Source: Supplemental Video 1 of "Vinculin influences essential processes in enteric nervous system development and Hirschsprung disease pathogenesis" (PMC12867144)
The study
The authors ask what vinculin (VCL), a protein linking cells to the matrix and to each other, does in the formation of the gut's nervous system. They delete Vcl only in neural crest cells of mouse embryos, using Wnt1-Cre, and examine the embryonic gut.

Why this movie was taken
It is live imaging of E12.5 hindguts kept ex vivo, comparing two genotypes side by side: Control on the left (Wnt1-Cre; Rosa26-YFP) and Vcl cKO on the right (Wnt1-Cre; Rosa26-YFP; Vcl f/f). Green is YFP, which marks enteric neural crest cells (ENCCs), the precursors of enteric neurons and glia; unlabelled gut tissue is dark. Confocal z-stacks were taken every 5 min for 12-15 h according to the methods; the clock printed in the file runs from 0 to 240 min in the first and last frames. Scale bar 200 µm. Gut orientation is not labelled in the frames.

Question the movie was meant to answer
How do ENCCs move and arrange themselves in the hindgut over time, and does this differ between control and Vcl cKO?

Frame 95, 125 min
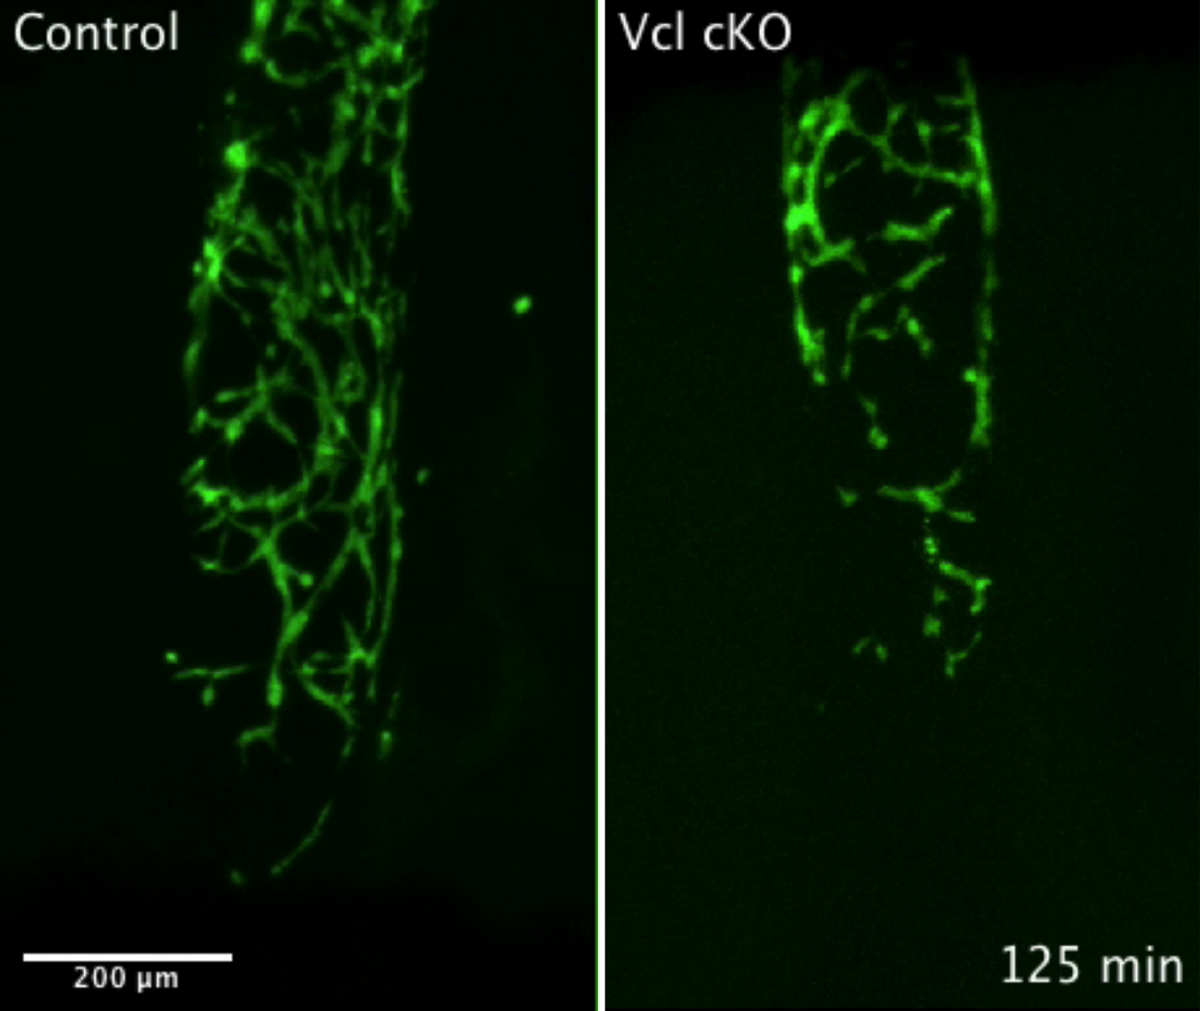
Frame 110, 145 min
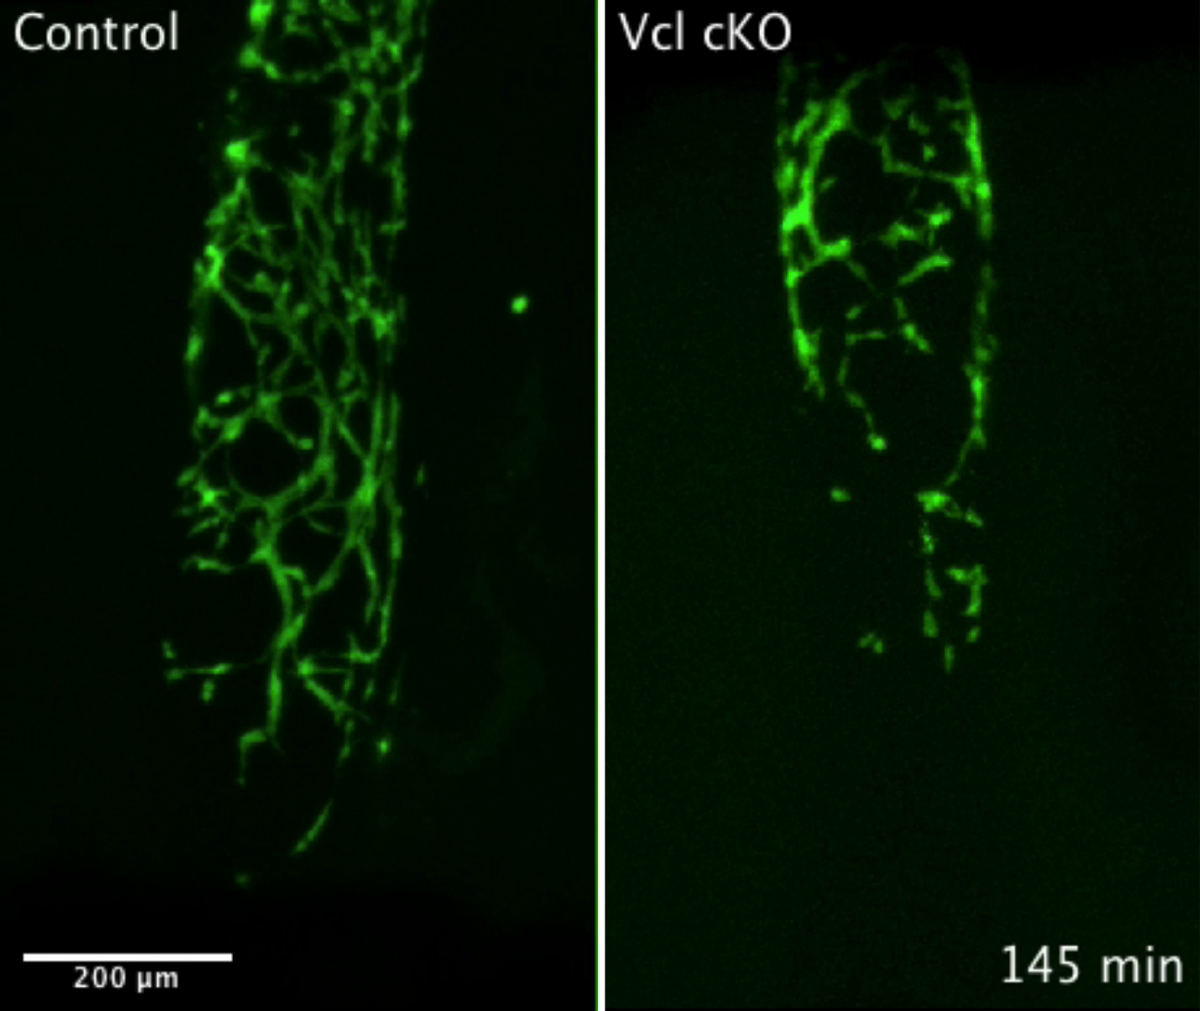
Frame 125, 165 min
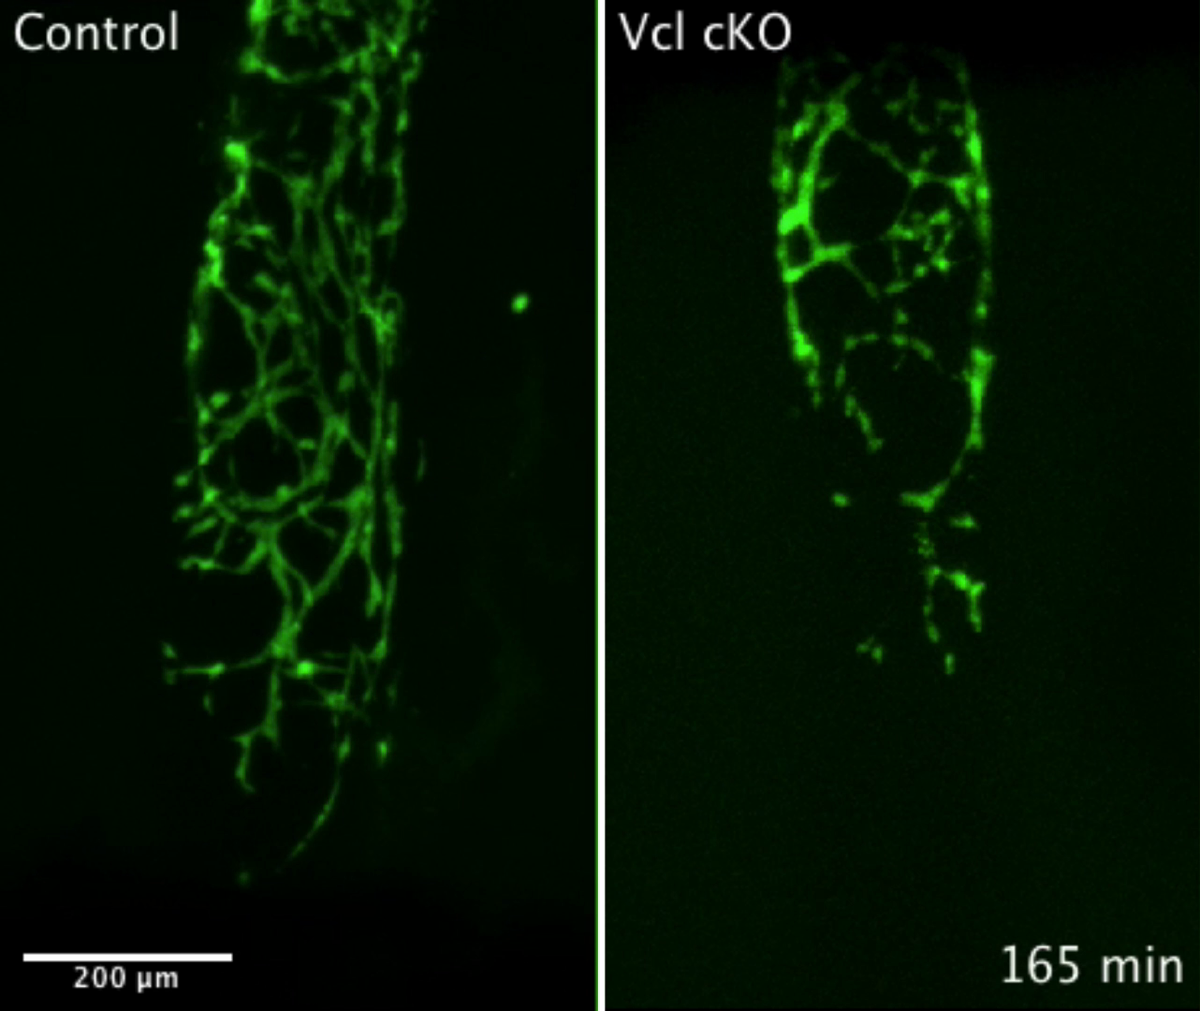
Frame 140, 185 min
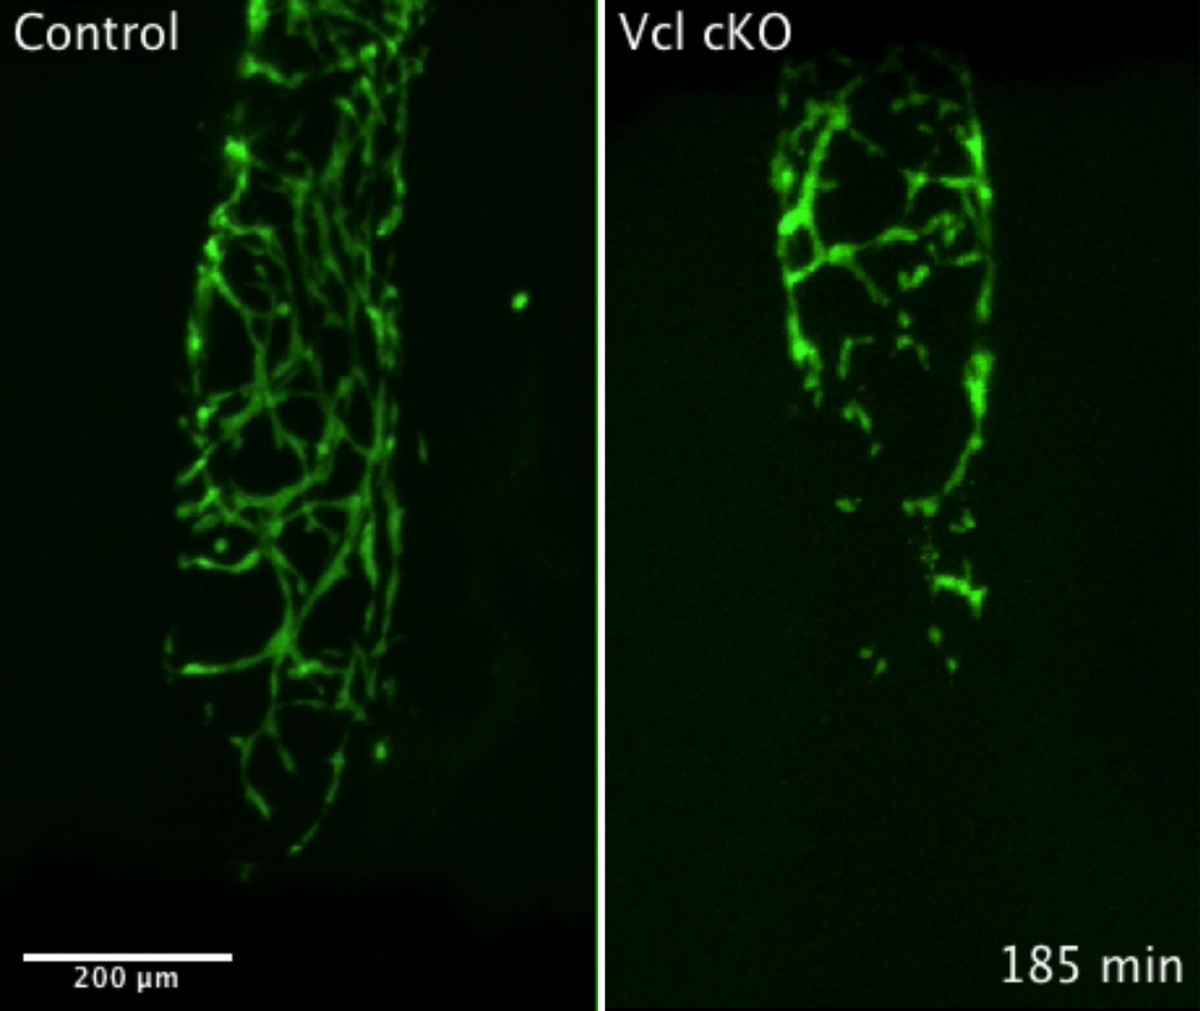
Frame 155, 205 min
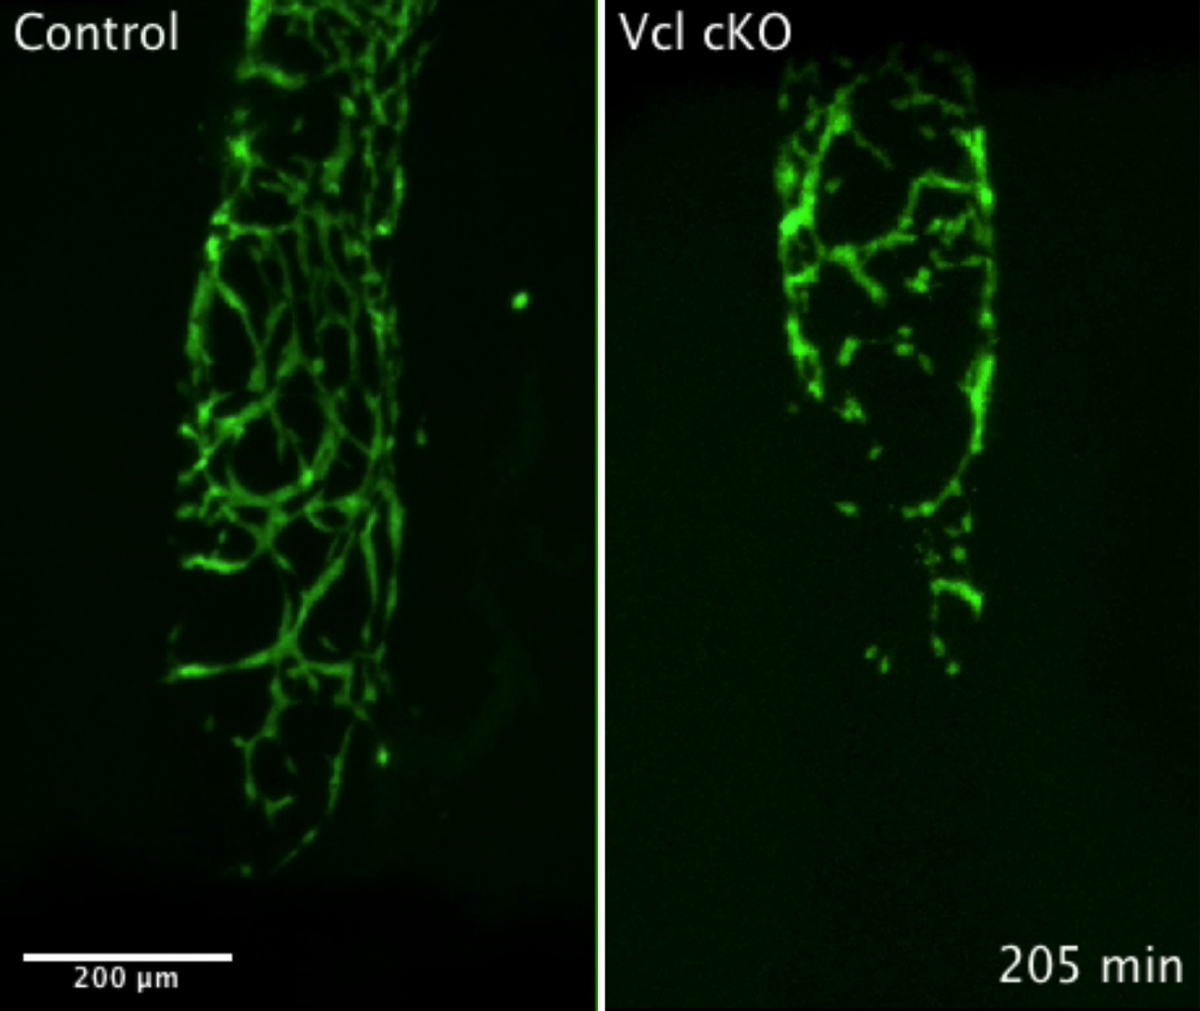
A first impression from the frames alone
A mutant process breaks into a trail of fine specks that stays in place for nearly two hours. Seen: the process running forward from the leading chain beads at about 105-125 min. By about 150-165 min it has become a cluster of very small YFP specks, which is still present in almost the same place at 240 min. Established: retracting processes normally draw their cytoplasm back, whereas dying cells leave apoptotic bodies, and migrating cells can leave retraction-fibre fragments or migrasomes. Inference: specks that persist without being pulled back or quickly cleared look less like clean retraction than like shed fragments, either from a torn process or from a dying bridging cell. The notes mention the specks but not how long they last. If bridging cells rupture or shed under load without vinculin, the gaps would come from loss of the linking cell as well as from weak junctions. I see no equally lasting speck cluster at the control front.

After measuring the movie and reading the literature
One mutant front cell crumbles into lasting specks
In one mouse gut lacking vinculin in its nerve-precursor cells, one bright segment linking the leading chain to the cells ahead shrank into a compact body and broke into a cloud of tiny specks that stayed to the end of the film, which looks more like an ordinary cell death than a torn process, though no death marker was imaged.

What cannot be settled comes first. This film has no nuclear, membrane or death marker, there is one mutant gut, and one clear event. Whether a cell died, and whether lack of vinculin had any part in it, cannot be tested here.

The specks are real, but the first reader's source needs correcting. At 65-80 min a long YFP-positive segment joins the branch point of the leading chain to the cells ahead. By 85-105 min it draws up into a compact, bright body: half-maximum area falls from about 319 to 110-141 pixels and the peak rises from about 135 to 232. Satellites appear at 105-115 min. By 160 min the body is a cloud of specks, which stays within about 10 pixels until the last image at 240 min. So the full cloud lasts about 80 minutes, not nearly two hours. Local signal in a following disc falls 81% from 105 to 235 min while the whole panel brightens, so bleaching is not the reason.

Shrinkage, budding and break-up look like a dying cell, perhaps apoptotic. A torn process is less likely because most specks come from the body, but a thin speckled thread is also present. Migrasomes are unlikely, since no cell is seen to crawl away.

Several measurements do not help the mutant reading. Of compact bright bodies followed to their end, 1 of 6 at the mutant front and 0 of 4 at the control front left specks, which is no difference. The one control hit elsewhere is a body fading among crossing processes. Isolated pieces increased in both panels. The speck detector recovered planted clouds only partly, and fired on crossing control processes. A looser group of lasting dots exists at the control edge. Automatic tracking of the body failed after 110 min. Culture or light damage remains as good a cause as genotype.

The paper uses this movie for broken chains, solitary cells and slower net migration. Figure 4B includes the same gut with a faint unmarked patch at the site; Supplementary Figure 2 plots only tracks. No dying cells were found by text search; cleaved caspase-3 is only in the antibody list. Death of enteric crest cells is known in Ret mutants, and solitary front cells are normal.

What is left is a modest lead: one gap in one mutant front coincides with break-up of the linking segment. Counting caspase-3-positive YFP cells at fronts of several guts of each genotype, fixed without imaging, would decide if it matters.

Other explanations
1. Torn or beaded process leaving fragments: for, a fine speckled thread joins body and branch point at 115-145 min; against, most specks come from the compact body. About 15%.
2. Migrasomes or retraction-fibre remnants: for, chick crest cells leave vesicles 0.3-2 µm wide in culture (PMC9270958); against, no cell is seen crawling away and the body itself is consumed. About 4%.
3. Division: a bright rounded body fits, but two daughters never appear. Below 2%.
4. Focus, projection or compression artefact: specks persist over many real time points beside sharp neighbours, and the panel does not dim. About 4%.
Cause, given death: phototoxicity, culture stress or chance death are as compatible as vinculin loss. Isolated pieces rose from 6 to 24 in the mutant panel but also from 11 to 23 in control, which does not favour a mutant-specific cause.

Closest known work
Nearest: PMC9186293 (opened, passages): discusses ENCC apoptosis in Ret-null foregut, found none in Ret51/51 enteric lineages, and cites Uesaka 2007/2008 for non-apoptotic death in colon. Same: crest-derived gut cells dying. Differs: Ret, not vinculin; no single chain-linking cell followed in the passages read.
PMC4101823 (opened, passages): single-cell live imaging of E12.5 colon; solitary wavefront cells are normal, mostly for 2-3 h. Same stage and tissue; no fragmentation in the passages returned.
PMC5131347 (opened, passages): time-lapse of beta1-integrin and Edn3 mutant ENCCs, some isolated and rounder; raises vagal crest apoptosis as untested.
PMC9270958 (opened, passages): chick cranial crest cells leave migrasomes and degrading retraction fibres in culture.
PMC12446381 (abstract only): FGL2 raises ENCC apoptosis in culture.
Left as new: only that one such break-up was filmed at the site of a chain gap in one vinculin-mutant gut.

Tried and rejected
Repeat-frame check: each image is held 3-4 frames, with a long hold at the end. Automatic speck-cluster search: too many hits in the dense control network to compare genotypes. Planted-cluster test: moderate recovery, none at 150 min. Isolated-piece counts and eccentricity: both panels fragment. Watershed tracking of the body: failed after 110 min by merging with neighbours. Follow-up of compact bodies: 1 of 6 against 0 of 4 at the fronts, no genotype difference. Fixed-window sums: contaminated by neighbours, replaced by a following disc. Ten literature searches found no direct precedent for vinculin and ENCC death.

